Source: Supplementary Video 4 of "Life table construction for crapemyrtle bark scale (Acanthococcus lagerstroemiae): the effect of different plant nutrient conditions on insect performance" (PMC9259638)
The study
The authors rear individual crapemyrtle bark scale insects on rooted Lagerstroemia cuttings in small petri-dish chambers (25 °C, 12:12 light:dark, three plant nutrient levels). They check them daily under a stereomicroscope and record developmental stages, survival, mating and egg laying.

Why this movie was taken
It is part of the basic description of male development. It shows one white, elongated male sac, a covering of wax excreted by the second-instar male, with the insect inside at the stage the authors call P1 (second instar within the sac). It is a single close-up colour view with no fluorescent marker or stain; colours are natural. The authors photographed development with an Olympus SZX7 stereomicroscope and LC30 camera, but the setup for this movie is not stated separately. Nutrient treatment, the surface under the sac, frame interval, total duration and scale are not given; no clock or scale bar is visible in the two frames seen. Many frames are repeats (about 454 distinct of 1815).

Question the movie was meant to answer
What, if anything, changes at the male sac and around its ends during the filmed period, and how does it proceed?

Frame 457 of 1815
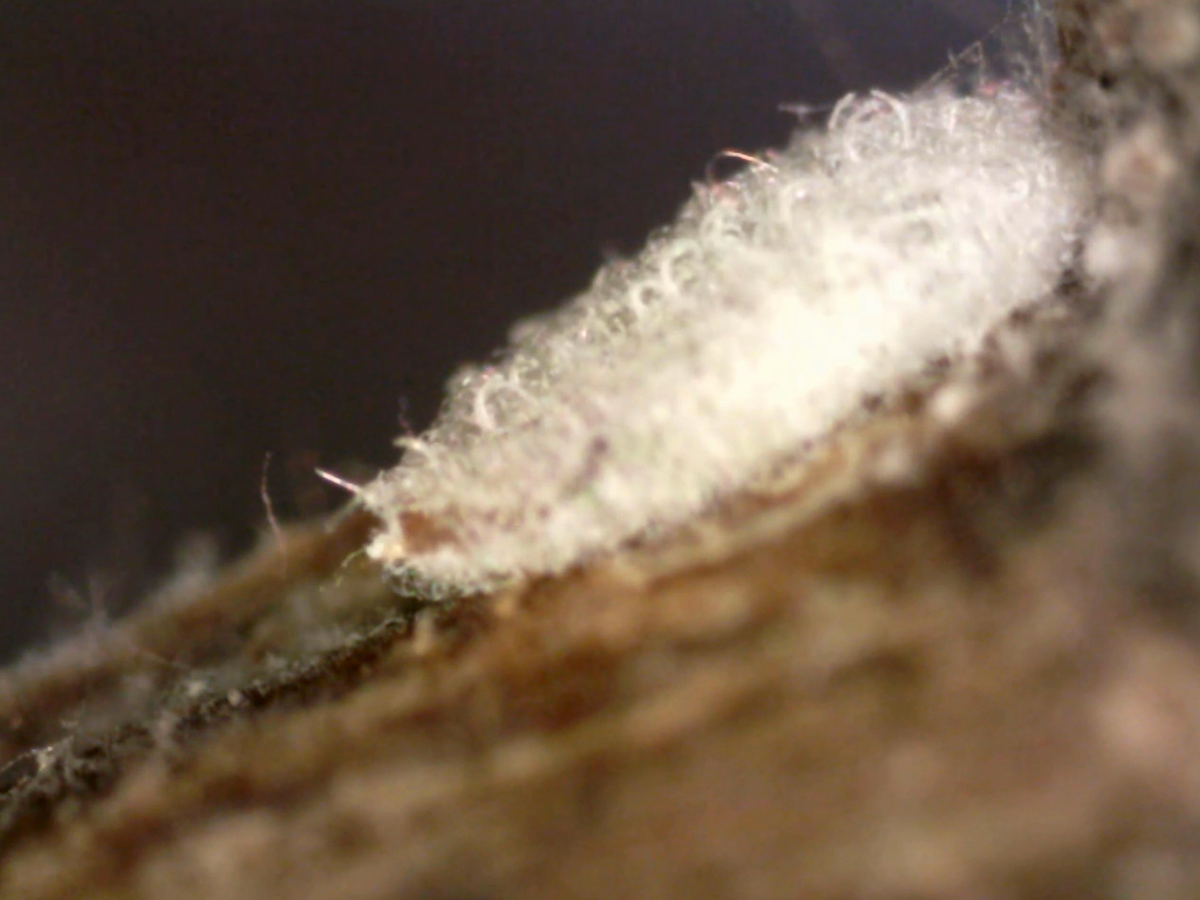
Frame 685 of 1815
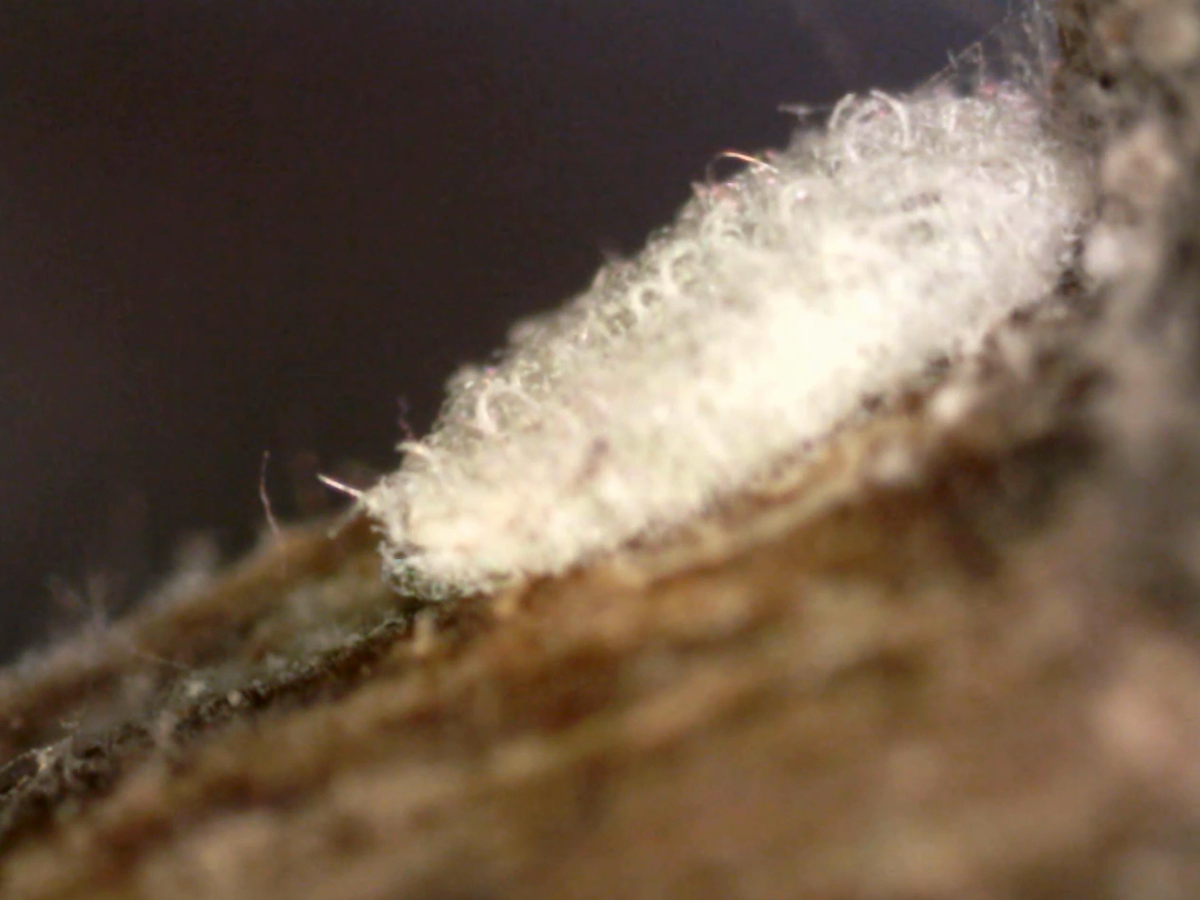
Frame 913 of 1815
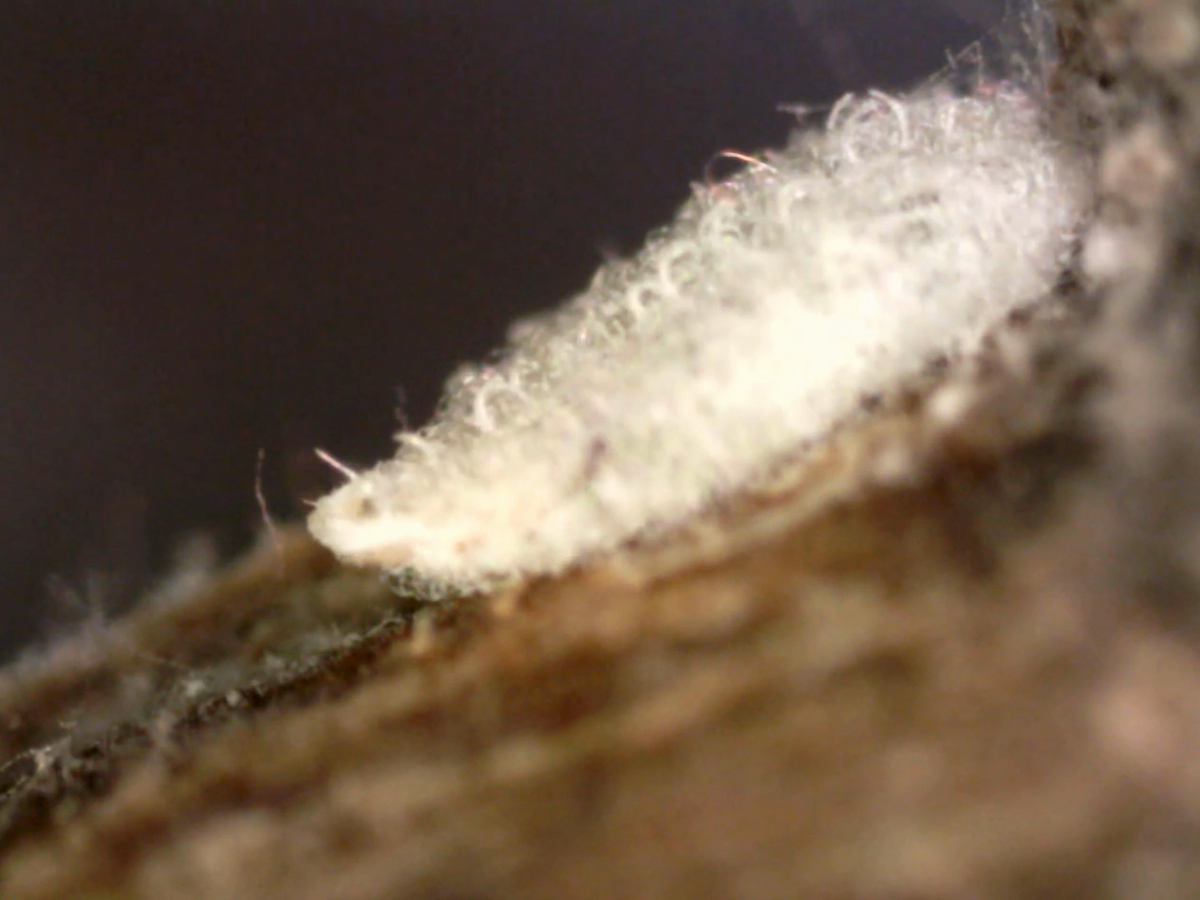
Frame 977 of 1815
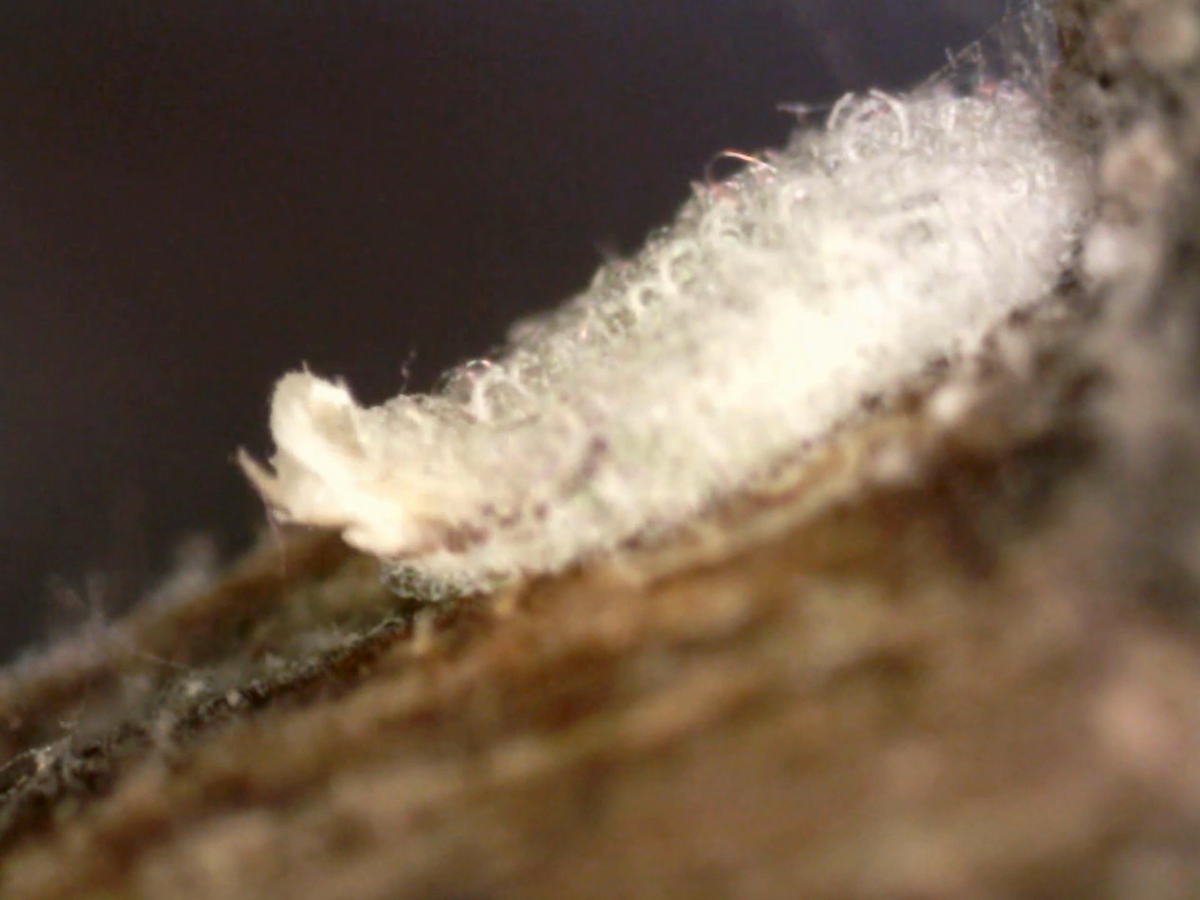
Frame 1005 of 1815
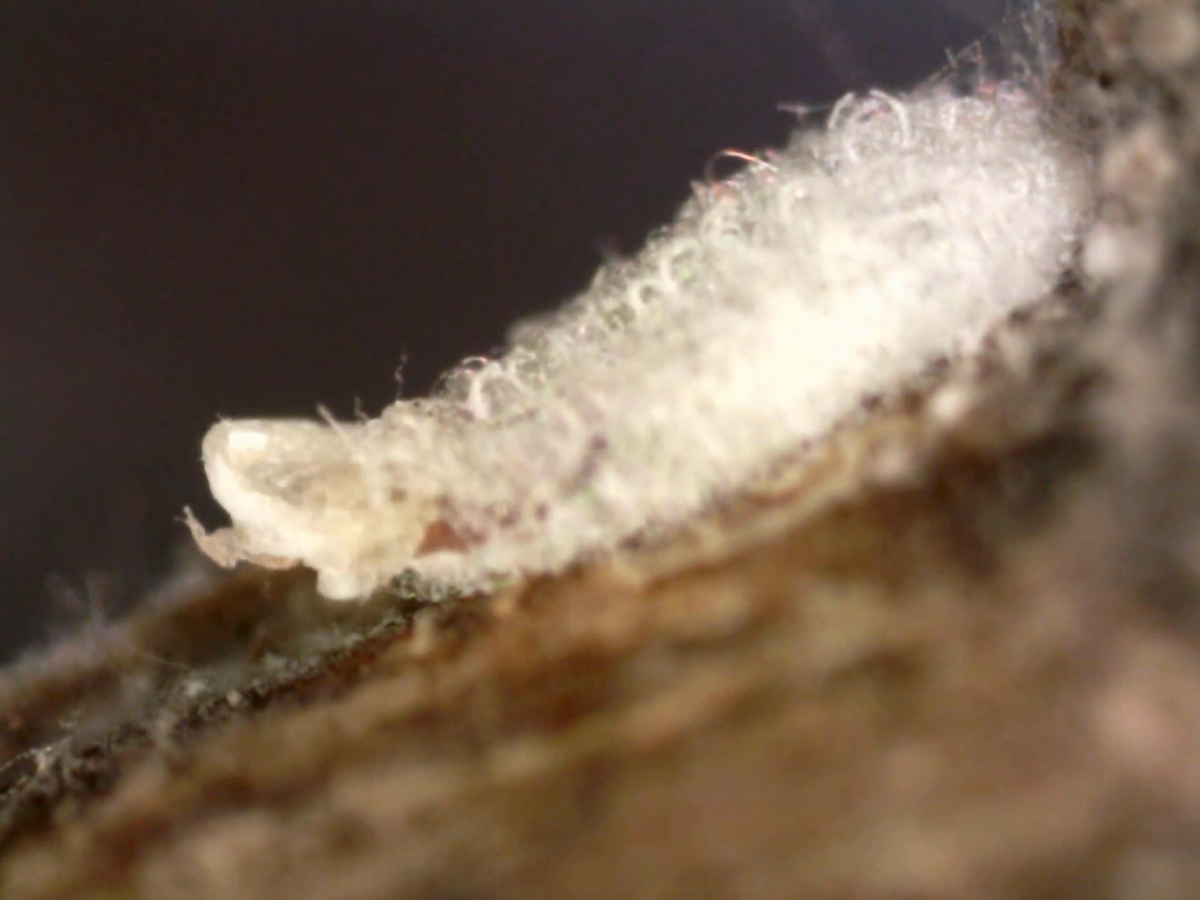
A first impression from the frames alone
The first push leaves the upper rim displaced, so the male seems to open the exit before the skin arrives. Compared with frames 1-259, the large curled wax loop and the thin twisted thread on the upper felt sit higher and further toward the free end from about 311-363 (judged by eye in the close-ups). The key frames are 622 and 674: neither body nor skin fills the gap, yet loop, thread and spike stay displaced and a grey hollow remains. The upper felt therefore yields with little recoil. This weakens the summary's idea of an elastic valve, because that hollow cannot be explained by a skin propping it open. Inference: the first bout may work as separate exit preparation, in which the rear forces a lasting doorway through which the skin leaves about 100 frames later and perhaps the adult much later.

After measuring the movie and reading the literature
First rear thrust leaves wax sac propped open
In one filmed male bark scale insect, the first rear thrusts of a moult broke and lifted the end of its wax sac, and the lifted wax stayed mostly up after the rear withdrew, about 70 frames before the loose skin was pushed out through the same gap.

Three tests that would settle the cause could not be run: probing an empty sac, seeing the insect inside, and filming another male. What follows rests on one sac and one moult.

The male moults inside a felted wax sac and must rid itself of the old skin through the rear end. The first reader proposed that it first forces a lasting exit and later pushes the skin out. The lasting lift is confirmed in this sac; its separate purpose is not shown.

Before frame 259 the free end is a mostly closed tip with a small dark slit. Thrusts lift the upper wax, the tip breaks at about 333-349 and the brown rear emerges. It withdraws at 577-613, leaving a grey hollow until about 677. Pale skin enters at about 681.

The large wax loop stands 32.8 px from its resting place while the rear is held out and 27.8-28.3 px while the gap is empty; the spike base keeps 82-85%. Attached end and bark stay within about 1 px. So 1 of 1 sacs kept most of its lift. It was not perfectly lasting: 14-15% recoiled quickly, and the loop slid back about 2 px over the last 680 frames, which my first tracker missed. Since frame times are unknown, a slow spring over hours remains possible.

Hidden support is the main doubt. Wax behind the gap brightens as pale skin nears, while the loop hardly moves; after expulsion the wax there returns to its resting colour with the loop still 32-34 px away. But the body is not visible under the loop, and the shed skin finally touches the rim.

The words before the skin arrives need care: the rear in the first bout probably still wore the old skin, and what comes later is the loosened skin. This is inferred from the white tip and bristle.

In Video 1 a first instar without a sac also pumps, extends, partly withdraws (white tip 323 to about 255 px) and then sheds its skin. This favours ordinary moulting movement that happens to open the sac. Against a close match, its skin starts slipping during the withdrawal and there is no clear empty pause. One movie of each kind cannot decide.

The paper says skins leave through the rear opening; Figs 1 and 2 and the supplement text do not show how it forms. PMC3890662 says adult males emerge backwards from their coverings. What is left as new is a small mechanical detail of a known event. Use by later skins or the adult is untested.

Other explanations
1. Elastic valve. For: 14-15% quick recoil, slow late return of about 2 px, rim rising with thrusts. Against: loop flat at 27.8-28.3 px through the empty-gap window. Real time per frame is unknown, so a slow spring over hours is not excluded. Purely elastic about 7%; some elastic part is seen.
2. Hidden body or skin still holding the felt up. For: the insect lies behind the hollow and cannot be seen through the wax; the wax behind the gap brightens from 203 to 215 at 641-677 as pale material nears. Against: the loop changes by 0.5 px or less while that happens; the spike base stands in front of the hollow and stays; after expulsion the wax behind the gap returns to a body-free colour (208/38 at 1349, 201/38 at frame 1) while the loop keeps 32-34 px. But then the shed skin touches the rim and may prop it. Main cause about 15%; part of the rise further back about 40%.
3. Dedicated exit preparation. For: the empty pause is distinct in Video 4 and not clearly matched in Video 1. Against: pumping and extension occur in Video 1 with no sac to open. About 20%.
4. Drift, focus, splices. Fixed controls, stable bark sharpness. About 1%.
5. Pre-formed slit merely widened. A dark slit shows before the first push and the paper says rear opening; breaking wax shows it was at least partly closed. About 50%, compatible with the best explanation.

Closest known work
PMC9259638 (source, opened): nearest. Same movie; skins leave by a rear opening. Left as new: measured lasting lift and small recoil of the rim before the skin arrives, in one sac.
PMC3890662 (opened, passages): second-instar males usually make a covering, cocoon-like in Eriococcidae, and adult males always emerge backwards from it. Same rear exit; differs in concerning adults, with no moult sequence or wax mechanics in the passages read.
PMC5198226 (opened, passages): prepupae and pupae of this species are completely enclosed by white sacs; no exit described there.
PMC3016965 (opened, one passage returned): mealybug biology; nothing relevant.
PMC2942807 (abstract only): ecdysis as a stereotyped sequence of shedding behaviours, in flies.
Nine of ten searches used; older scale-insect monographs are mostly not reachable.

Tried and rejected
- Fixed frame-1 template with a ±30 px limit: saturated on the loop and lost the thread.
- Chained tracker: whole-pixel steps hid the slow late return; replaced by a fixed frame-641 sub-pixel template. Main percentages unchanged.
- Spike base late in the movie: rejected in both trackers.
- Automatic Video 1 tip by background difference stuck on a stripe; a white-tip measure replaced it.
- Wax colour as a sign of a hidden body: informative behind the gap, not decisive under the loop.
- Video 3: the forming sac is too small to show the opening. Videos 2 and 5: no sac moult. Video 6 not opened; by caption, mating.

